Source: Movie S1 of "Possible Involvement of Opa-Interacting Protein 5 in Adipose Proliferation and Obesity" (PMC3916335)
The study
The authors ask what the protein Oip5 does in fat cells. They raise or lower its expression in mouse 3T3-L1 preadipocytes and adipocytes, and in mouse fat tissue, and compare with controls.

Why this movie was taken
To watch individual living adipocytes over time, alongside stained fixed cells. CAR-3T3-L1 cells (3T3-L1 carrying an adenovirus receptor) were differentiated into adipocytes, infected with adenovirus and reseeded 24 h later. The caption does not say which virus is shown: the Oip5 virus is likely from the text, but the β-galactosidase control is not excluded. Single greyscale panel, apparently transmitted light on a confocal microscope; no fluorescent marker is shown. The dish was kept at 37°C. Images were taken every 6 min, between 24 and 44 h after reseeding; the file has 62 frames, so it probably covers only about 6 h of that period. No clock is printed. White arrows were added by the authors to point out cells. Scale bar 30 µm.

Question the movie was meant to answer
What do individual cells in a differentiated adipocyte culture do over several hours?

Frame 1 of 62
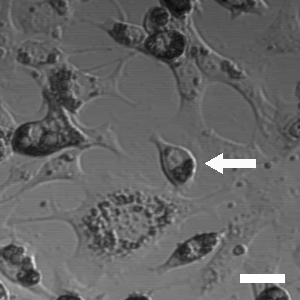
This is a culture of 3T3-L1 cells, fibroblast-like preadipocytes that hormonal induction turns into fat cells. In established work, induction first drives about two rounds of division; the cells then leave the cell cycle, switch on PPARγ and C/EBPα, and store triglyceride in droplets coated by perilipins. Mature adipocytes are therefore normally considered non-dividing, although live imaging elsewhere has caught droplet-containing 3T3-L1 cells dividing [PMC5407891]. Oip5 is known elsewhere as Mis18β, part of the complex that recruits the CENP-A chaperone to centromeres [PMC11315898], so raising it could plausibly affect proliferation as well as fat storage. The movie follows whether individual cells stay put, move, divide, merge or die, although the virus used is not certain.

Differentiation is uneven here. One broad, well-spread adipocyte, about 60 µm across, holds many small refractile droplets in a ring around a clearer centre that is probably its nuclear region. Other fat-laden cells are compact and thick, with droplets crowded together, while thin cells with few droplets stretch between them and may be incompletely differentiated. Cell-free gaps and long processes fit a sparse, reseeded culture still attached to the dish.

The arrowed cell is small and teardrop-shaped, with dark, probably lipid-filled inclusions packed at one end beside a pale area, likely the nucleus. Its single tapering process suggests polarity, but one frame cannot show whether it is migrating, and it shows no clear sign of division.

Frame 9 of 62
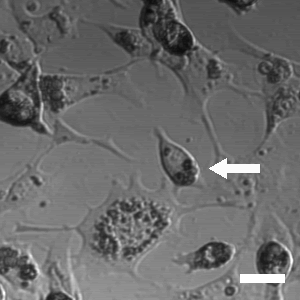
Fat-laden cells are actively crawling and reshaping, so lipid loading has not immobilised them. Over about 48 minutes, the thick, dark adipocyte at the left edge moves roughly 25 µm past its droplet-rich neighbour and becomes triangular, while other droplet-bearing cells enter from the right and lower edges. Such movement probably reflects actin-driven protrusion and myosin contraction, with adhesions made and released.

The spindle-shaped cell flutters at one tip, then rounds that end and shortens its opposite tail to a ragged stub, consistent with a polarity change; this alone is not mitotic rounding. The broad adipocyte draws its droplets into a tighter, more evenly filled cluster while its thin processes remain attached, suggesting partial contraction, though a focus shift could contribute.

The arrowed cell barely travels. It lengthens slightly, its droplet end briefly ruffles, and its single clump of inclusions loosens into separate groups, probably through cytoskeletal remodelling. No cell visibly divides, fuses or dies.

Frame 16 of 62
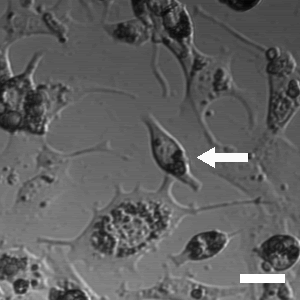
The arrowed cell is switching from one-ended to two-ended polarity. It first shortens slightly, then its droplet-rich end, which until now put out only short, passing spikes, pushes out a tapering process roughly 10 µm long within about 20 minutes, while the opposite process lengthens. The cell body shifts only several micrometres. Actin-driven protrusion anchored by new adhesions would explain this, and opposing pull from the two ends could draw the body into a spindle. That looks like spreading or searching, not preparation for mitosis, when cells usually withdraw and round up.

The small oval adipocyte below does much the same, keeping its tail and sending a fine process from its rounded end. The broad adipocyte stays put, shortening one process while another becomes thin and taut. Its clearer centre is distinct again, but its droplet field is still only about 52 µm long against about 60 µm at the start, so the earlier tightening has lasted.

At the left, the two fat-laden adipocytes press together and their sharp boundary becomes hard to trace. Overlap could explain this, so fusion is not shown. No division is visible.

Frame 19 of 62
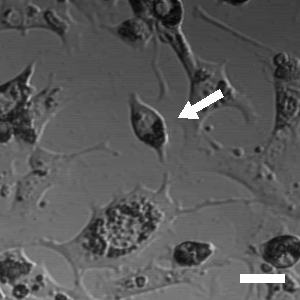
The arrowed adipocyte has left its two-ended, stretched state and begun to migrate, advancing roughly 20-25 µm in 18 minutes with the pale, probably nuclear end leading and the lipid inclusions trailing. The front advances fairly steadily for about 12 minutes. The rear lags, then pulls in abruptly between the second and third of these frames, shortening the cell from about 60 to 45 µm. The body then nearly stops while the tail lengthens slightly. This fits actin-driven protrusion at the front, with myosin tension probably releasing rear adhesions. Spreading was therefore an incomplete reading of the two-ended shape: it preceded directed movement, and the droplet-end process became the tail. Contact with the broad adipocyte's nearby process may have repelled the cell, but overlap is not proof of contact.

The small oval adipocyte also withdraws both processes, becoming a compact teardrop about 10 µm away. The broad adipocyte shifts only slightly. No cell visibly divides, and partial withdrawal alone is not mitotic rounding.

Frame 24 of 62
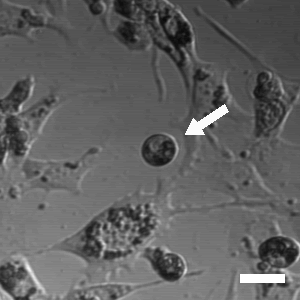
The arrowed adipocyte has pulled in both processes and become a smooth sphere, most likely entering mitosis despite its fat load. Within about 12 minutes it shortens from roughly 45 µm to a ball about 23 µm across, then stays round for another 18. Its body is drawn back toward the droplet-rich tail, so the earlier migration was brief, and the shortening I read as rear release may have begun this rounding. In other cells, mitotic rounding comes from adhesion disassembly, a stiffened actomyosin cortex and raised internal pressure.

The inclusions, first massed at one side, spread around the periphery and the pale area becomes less distinct, possibly through nuclear envelope breakdown and spindle assembly, though rotation could look similar. The cell shows no blebbing or fragmentation, which argues against typical apoptosis, but simple detachment remains possible until it divides or respreads.

The small oval adipocyte instead ruffles, extends lobes and moves beside the broad adipocyte, ending round with a knobbly protrusion. The broad cell remains spread.

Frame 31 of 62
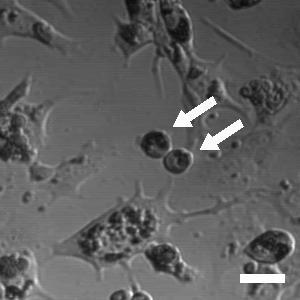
The arrowed adipocyte divides, confirming that its rounding was mitotic rather than simple detachment. Within 6 minutes the sphere becomes two deeply indented lobes, and 6 minutes later two rounded daughters sit side by side. In other animal cells, the anaphase spindle activates RhoA at the equator, and an actomyosin ring cuts the cell in two. The daughters, about 19 and 17 µm across, together conserve the volume of the 23 µm mother. The dark inclusions straddle the furrow during cleavage and both daughters carry some, but the larger daughter then looks up to twice as dark as her sister, so probable lipid stores seem shared unequally. They stay round and touching for 30 minutes, with only slight surface bulging, and a remaining midbody bridge cannot be resolved.

A second cell, the thin spindle with only a few droplets at the lower edge, also rounds up and about 30 minutes later appears as two round bodies, so division is not unique here; with so little visible lipid it may be a preadipocyte. The small oval adipocyte only ruffles. The broad adipocyte stays spread while its small droplets gather into fewer, larger clumps, through clustering or fusion. Droplets alone do not prove terminal differentiation, and without a control this cannot be credited to Oip5.

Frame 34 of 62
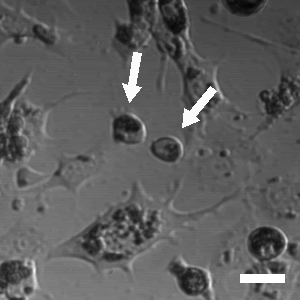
The two daughters pull apart and become separate cells about 48 minutes after cleavage. The daughter with more inclusions acts first, pushing lobes from the side facing away from its sister, then stretching in that direction while still touching her at a narrow neck. Between the last two frames contact is lost and it rounds up again, having travelled about 20 µm; the sister shifts about 10 µm the same way and tapers toward it, as if towed before release. Polarised protrusion and renewed adhesion probably supplied the pull; in human fibroblasts delayed in abscission by earlier detachment, migrating daughters can snap the bridge by traction [PMC5823655]. No bridge is visible across the gap, which fits abscission, although a thin midbody thread could escape detection.

The leading daughter keeps dense inclusions beside a pale area, possibly its re-formed nucleus, whereas its sister looks paler, strengthening the case for unequal lipid inheritance.

The small oval adipocyte crawls away from the broad one, which stays spread. At the lower right, the large inclusion-rich cell becomes circular again after a short spell as a teardrop. It has been compact and rounded for about two hours already, so this is more likely a shape fluctuation of a weakly spread cell than mitotic entry.

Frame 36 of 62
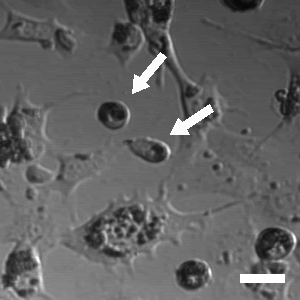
The two daughters have become independently motile cells within an hour of cleavage. The inclusion-rich one moves about 12 µm further from its sister in 6 minutes, trailing a short tail, then withdraws the tail and rounds up again, barely advancing. Such stop-and-go motion probably reflects adhesions that are still immature after mitosis. The paler sister first pushes out a small knob, then stretches to about 30 µm, its pale end leading and its inclusions at the rear, the same arrangement its mother had when migrating. The knob is probably an actin-driven protrusion; a midbody remnant there cannot be excluded.

The droplet-rich cell near the broad adipocyte, probably the small oval one, pulls in its protrusion and becomes a smooth sphere. It may be entering mitosis, but temporary retraction is equally possible. The lower-right sphere stays round and undivided. The broad adipocyte shortens its processes, leaving a scalloped, spiky edge that suggests retraction fibres, yet remains spread.

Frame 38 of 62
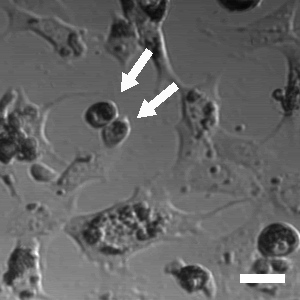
The paler daughter crawls back to its inclusion-rich sister, so the separation after division was temporary. In the first 6 minutes its front knob is replaced by a ruffled, fan-like protrusion facing the sister, while the rear moves less and trails a fine thread, probably a retraction fibre. The body then jumps roughly 20 µm and shortens against the sister, which shifts only about 8 µm. This sequence supports an actin-driven front, with myosin probably pulling in the rear. A persisting midbody tether could guide the return, but none is visible; chance or shared direction is also possible. A clear boundary remains between the daughters, so they touch rather than fuse.

The smooth, droplet-rich sphere below the broad adipocyte pushes out lobes on two sides without dividing, making temporary retraction likelier than mitotic entry. The larger lower-right sphere stays round and undivided. The broad adipocyte smooths its spiky lower edge and extends its left tip, consistent with respreading.

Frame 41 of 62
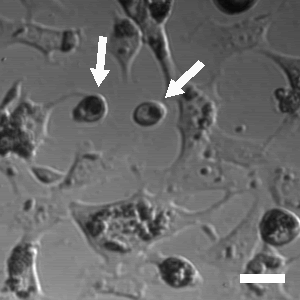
The paler daughter leaves her sister a second time, now in a stretch-and-release step, so the reunion was brief and the two behave as separate motile cells. She first extends a fine process from her inclusion-bearing end while her opposite end lengthens onto the edge of a flat cell on the far side. Twelve minutes in, she is a spindle about 42 µm long, yet her body has hardly moved. Then, within 6 minutes, she lets go of the flat cell at the rear, travels roughly 27 µm and rounds to about 20 µm. Tension stored between adhesions at both ends, with myosin pulling the body toward the firmer one, would explain the sudden jump. The inclusions lead this time, so the pale-end-first arrangement is not a fixed polarity.

The inclusion-rich sister drifts only about 8 µm the other way and stays rounded, with a small bulge. The droplet-rich cell below the broad adipocyte briefly extends a stalked knob, then withdraws it, again without dividing. The large lower-right sphere remains undivided, more than two and a half hours after it rounded.

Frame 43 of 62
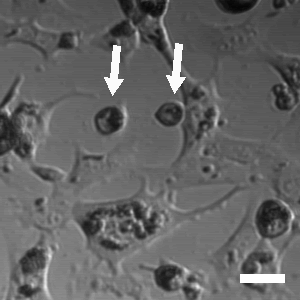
The inclusion-rich daughter reverses direction and follows her sister, so both are still repolarising rather than settling down. She first drifts about 4 µm away, withdraws her bulge and forms a small point on the opposite side. In the next 6 minutes she jumps about 18 µm toward her sister and is round again, with inclusions now gathered at the leading side. The paler daughter advances more evenly, about 13 µm in all, drawing out an 8 µm tail and then retracting it to a point as she reaches a thin, droplet-bearing neighbour on the side opposite the flat cell she released. Rear contraction after weak adhesion would explain this; being stopped by the neighbour is plausible. The gap between the sisters ends near 40 µm, as before, with no visible bridge.

The droplet-rich cell below the broad adipocyte pushes out inclusion-bearing lobes that persist for 6 minutes. Large-scale protrusion seems likeliest, but unequal division or early blebbing death remains possible. The large lower-right sphere is still undivided almost three hours after it rounded, far longer than the arrowed cell's half hour, which argues against ordinary mitosis without excluding arrest.

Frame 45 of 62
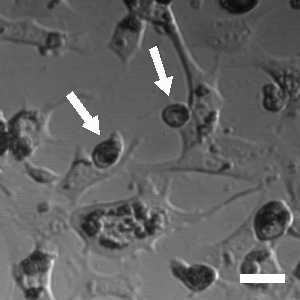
The inclusion-rich daughter abandons the pursuit and crawls off toward the broad adipocyte, again by stretching and then releasing. She first elongates to about 38 µm, with a wide protrusion ahead, a thin tail behind and her body moved only about 7 µm. In the next 6 minutes she jumps roughly 18 µm and rounds up against a thin, flat cell, keeping a small knob at the rear. Firmer front adhesion plus myosin contraction probably drives this. Her paler sister loses her pointed tail and stays round beside the thin neighbour, shifting about 4 µm as it shifts too. The sisters' centres are now about 53 µm apart, so following was not sustained.

The droplet-rich cell below the broad adipocyte reabsorbs its lobes into one body displaced toward them, then extends a blunt lobe on the opposite side. This favours lobe-led movement over the unequal division or blebbing death I considered. The large sphere remains undivided about three hours after it rounded, further weakening the mitotic reading.

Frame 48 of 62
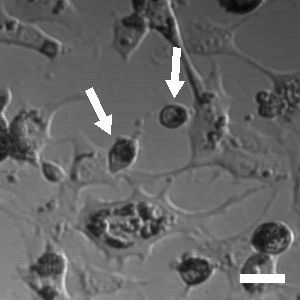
The inclusion-rich daughter reverses again, so neither daughter has yet established lasting polarity. In the first 6 minutes she absorbs her knob and moves about 14 µm roughly toward her sister, so the knob I called rear may have been the new front. She then slips back about 5 µm, becomes oval, and finally stretches into an angular shape with a point facing away from her sister. Competing protrusions on weak adhesions would explain this. Her paler sister tapers toward her, drifting about 4 µm, then rounds up back beside the thin neighbour. The gap between their centres narrows to about 42 µm. Faint beads between them could be a retraction fibre or a neighbour's withdrawn process; they do not establish a surviving midbody bridge.

The droplet-rich cell below the broad adipocyte withdraws its blunt lobe, then sends out several small knobs and a stalk without much travel. The large sphere shifts about 12 µm against the cell beneath it, suggesting loosened attachment, and remains undivided more than three hours after it rounded.

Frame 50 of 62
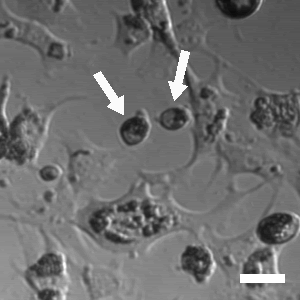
The inclusion-rich daughter now crawls steadily toward her sister, a sustained directed move rather than another stretch-and-release jump. She covers about 9 µm in each 6-minute step, loses the point facing away, and carries a pale knob on her leading side where the faint beads had been. The beads were therefore probably part of her own protrusion, or a fibre along which she was pulled, with actin pushing the front and myosin drawing in the rear. Her sister stays beside the thin neighbour but forms a fine tip facing her. Their centres are now about 27 µm apart, but no bridge is visible, so a surviving midbody tether remains only a possibility.

The droplet-rich cell below the broad adipocyte withdraws its knobs, then pushes out a new lobe. The large sphere becomes slightly oval and shifts about 7 µm away from the cell beneath, with no furrow about three and a half hours after it rounded. The broad adipocyte stays spread.

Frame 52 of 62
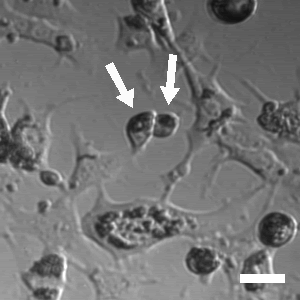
The daughters meet again, about two and a half hours after cleavage, this time with both contributing. Within 6 minutes the inclusion-rich daughter advances about 6 µm and her paler sister about 5 µm toward her, pulling away from the thin neighbour and losing the tip that faced her sister. Mutual movement fits pull between protrusions that touched, or a shared fibre, though chance approach or an unseen midbody tether cannot be excluded.

Once together, they barely travel. Their contact flattens and lengthens slightly, probably through cell–cell adhesion, and a clear boundary argues against fusion. The inclusion-rich daughter then draws out a pale, pointed end away from that contact, with her inclusions on the other side; this may begin respreading or another departure.

The thin neighbour narrows and sharpens its processes, suggesting contraction. The droplet-rich cell below the broad adipocyte withdraws most lobes, and the large sphere becomes circular again, still without a furrow almost four hours after it rounded.

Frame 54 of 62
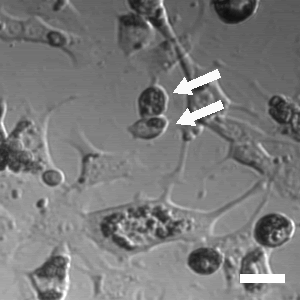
The daughters stay attached and turn around each other. Within 6 minutes their shared axis swings by about a quarter turn from side-by-side to stacked, then holds for 6 more, so adhesion at their contact probably transmits movement while at least one cell grips the dish only weakly. The upper cell, large and packed with inclusions, is probably the inclusion-rich daughter, while the lower, with one compact clump in a pale body, is probably her sister. The lower cell now has a pale pointed end like the one the inclusion-rich daughter had before the turn, and orientation changes apparent load, so identity is likely rather than certain.

The upper cell then lengthens, and a short process, hers or that of the flat cell above, appears at her free end, while the lower one flattens to a lens: possible early respreading. Their boundary persists, without fusion.

Below the broad adipocyte, the droplet-rich cell becomes a smooth sphere again, but its earlier reversals caution against calling mitosis. The large sphere remains uncleaved about four hours after it rounded.

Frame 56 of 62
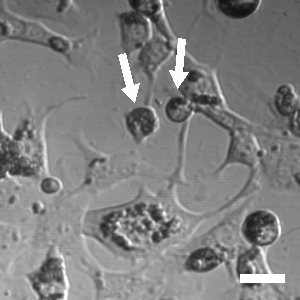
The daughters swing back and then part for the third time, about three hours after cleavage. In the first 6 minutes, judged by their inclusion loads, their axis reverses by about 110° to nearly its former side-by-side position while they stay in contact; the paler cell moves about 18 µm and lands beside the thin neighbour. The pair has therefore rocked rather than rotated steadily, as if pulled by changing holds on the surroundings. A gap of about 5 µm then opens as the paler daughter presses against that neighbour's knobby edge and her sister drifts only slightly. Competing adhesion to the neighbour probably broke the weaker sister contact, and no bridge is visible.

One daughter stays packed with inclusions and the other pale with one clump despite rounding and turning, which supports unequal inheritance. The flat cell above narrows and extends a process to the inclusion-rich daughter.

The droplet-rich sphere below the broad adipocyte elongates and sprouts knobs again, against mitosis. The large sphere remains uncleaved more than four hours after it rounded.

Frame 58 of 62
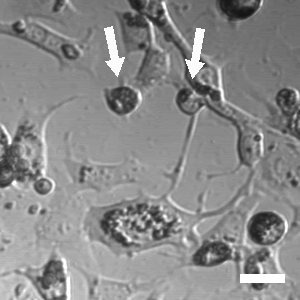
The daughters separate further, and the inclusion-rich one does most of the travelling by another stretch-and-release step. In the first 6 minutes her body moves only about 4 µm while she draws out a tapered tail, reaching roughly 29 µm long. In the next 6 she withdraws it, jumps about 18 µm away from her sister and rounds up, with a small point left on her far side. Myosin contraction releasing the rear would explain this. The flat cell above replaces its narrow process with a broad, ruffled sheet reaching toward both daughters, so its contact may have offered traction or a pull.

The paler daughter stays against the thin neighbour and shifts about 9 µm with it, suggesting she is partly carried. The sisters' centres widen from about 27 to 44 µm. Their different inclusion loads persist, supporting unequal inheritance.

The droplet-rich cell below the broad adipocyte becomes a smoother oval, and the large sphere remains uncleaved more than four hours after it rounded.

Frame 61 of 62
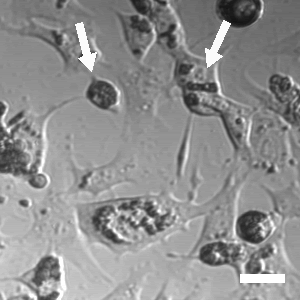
The daughters now diverge in behaviour as well as position: one keeps crawling, while the other appears to begin respreading. The inclusion-rich daughter first moves about 4 µm, slows while pushing an inclusion-bearing lobe away from her sister, then shifts roughly 8 µm that way and becomes compact again. Protrusion followed by myosin-driven contraction fits. The paler daughter stays round for 6 minutes, then flattens along the thin neighbour, probably through adhesion; their boundary becomes hard to trace, but overlap is likelier than proven fusion. Their centres end roughly 60 µm apart, about 3.5 hours after cleavage.

The flat cell's sheet thins and spreads between them, while the long process below the paler daughter loses its distal attachment and recoils to a free, thickened tip.

The droplet-rich cell below the broad adipocyte extends another lobe without visibly dividing. The large sphere shifts about 8 µm and roughens at one edge, still uncleaved almost five hours after it rounded.

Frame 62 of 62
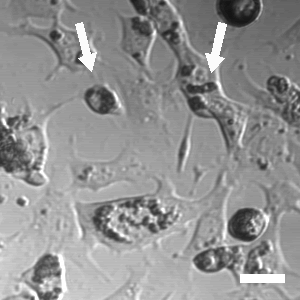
The daughters end the movie as two separate cells about 3.6 hours after cleavage, so this droplet-bearing cell completed division and both products survived through the recording. In these 6 minutes the inclusion-rich daughter shifts only about 4 µm, stays compact and sharpens a small point toward the flat cell's sheet. Her inclusions now surround a pale area, possibly her nucleus; she has probably turned, a reminder that apparent lipid load depends on orientation. The paler daughter stays flattened among her neighbours, her boundary still hard to trace, consistent with respreading but not proof of fusion.

The cell beneath the large sphere no longer shows its fine side process and moves several micrometres that way, suggesting retraction with traction. The sphere shifts about 4 µm and shows no furrow after almost five hours in a rounded state, broken only by brief changes of shape, making ordinary mitosis unlikely. The broad adipocyte remains spread, its once small, separate droplets now gathered in fewer, larger clumps. Lipid-bearing cells here can divide and migrate, but full differentiation and an Oip5 effect remain unproven.

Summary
Lipid-laden 3T3-L1 cells remain motile: they crawl, reshape and reverse polarity, probably through actin protrusion, adhesion and myosin contraction. Taking 6 min per frame, the arrowed cell, with clumped, probably lipid inclusions, stretched from both ends by about 90 min and migrated briefly until 108 min. It withdrew its processes and was a smooth sphere by about 120 min. It furrowed at about 144 min and was two daughters by about 150 min, which fits mitotic rounding followed by an actomyosin ring. The inclusions passed to both, apparently unequally: the larger daughter, about 19 µm against 17 µm across, looked darker.

The daughters stayed touching, parted at about 198 min, and met again at about 222 and 300 min. Their shared axis swung by a quarter turn at about 312 min and probably rocked back by 324 min; they separated again by 330 min. At 366 min, one remained compact while the other had flattened among its neighbours, probably respreading. A second cell at the lower edge, with only a few droplets, rounded by 144 min and appeared to have divided by 174 min. The broad, many-droplet adipocyte stayed spread and undivided throughout, while its small droplets gathered into fewer, larger clumps.

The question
The movie answers this partly. Individual cells behave differently: some stay spread, many crawl and change shape, and at least one inclusion-bearing cell completes division. Frames 19–24 show it rounding, frames 25–26 cleaving, frame 31 two daughters, and frames 34–62 mostly separate motile cells. Frames 25–30 also support a probable second division, of a lipid-poor cell. No fusion or death is established.

That division is clear, but the cell's identity is less so. Elsewhere, droplet-containing 3T3-L1 cells have also been filmed dividing [PMC5407891], and the paper's companion movie shows a more obviously droplet-filled cell separating into two. No marker here shows that the inclusions are lipid or that the cell was fully differentiated; it may have been incompletely differentiated. The unknown virus, absent control and few divisions leave Oip5's effect and the division frequency unanswered.

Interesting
1. The daughters seem to inherit different inclusion loads (frames 26–62). One was usually darker than her sister, up to about twofold soon after cleavage, though nearly equal around frames 43–50. Unequal lipid inheritance could make sister fat cells differ metabolically. Confidence is moderate at best, because orientation alters apparent load and identity through the turn at frames 52–55 rests partly on that load. Three-dimensional live lipid-dye imaging through division would measure each share.

2. The sisters repeatedly part and return (frames 34–56). A midbody thread, shared fibres or sister adhesion could guide them. The behaviour is clear but its cause is not. No bridge was visible, whereas the companion movie does show a beaded thread between separating products, so a bridge that thick is unlikely here; a finer one, or chance, remains possible. A membrane label with a midbody marker, plus comparison with unrelated cell pairs, would test this; cutting any thread would test its role.

3. A large, inclusion-rich cell at the lower right stays rounded, apart from a brief teardrop shape, for almost five hours without a furrow (frames 14–62). The arrowed cell needed under half an hour from sphere to cleavage. The large cell could be arrested in mitosis or simply weakly attached; I favour poor attachment, with low to moderate confidence. Fluorescent histone, cyclin B and adhesion markers would distinguish these, and comparing Oip5 with control virus would test any centromere-related effect.

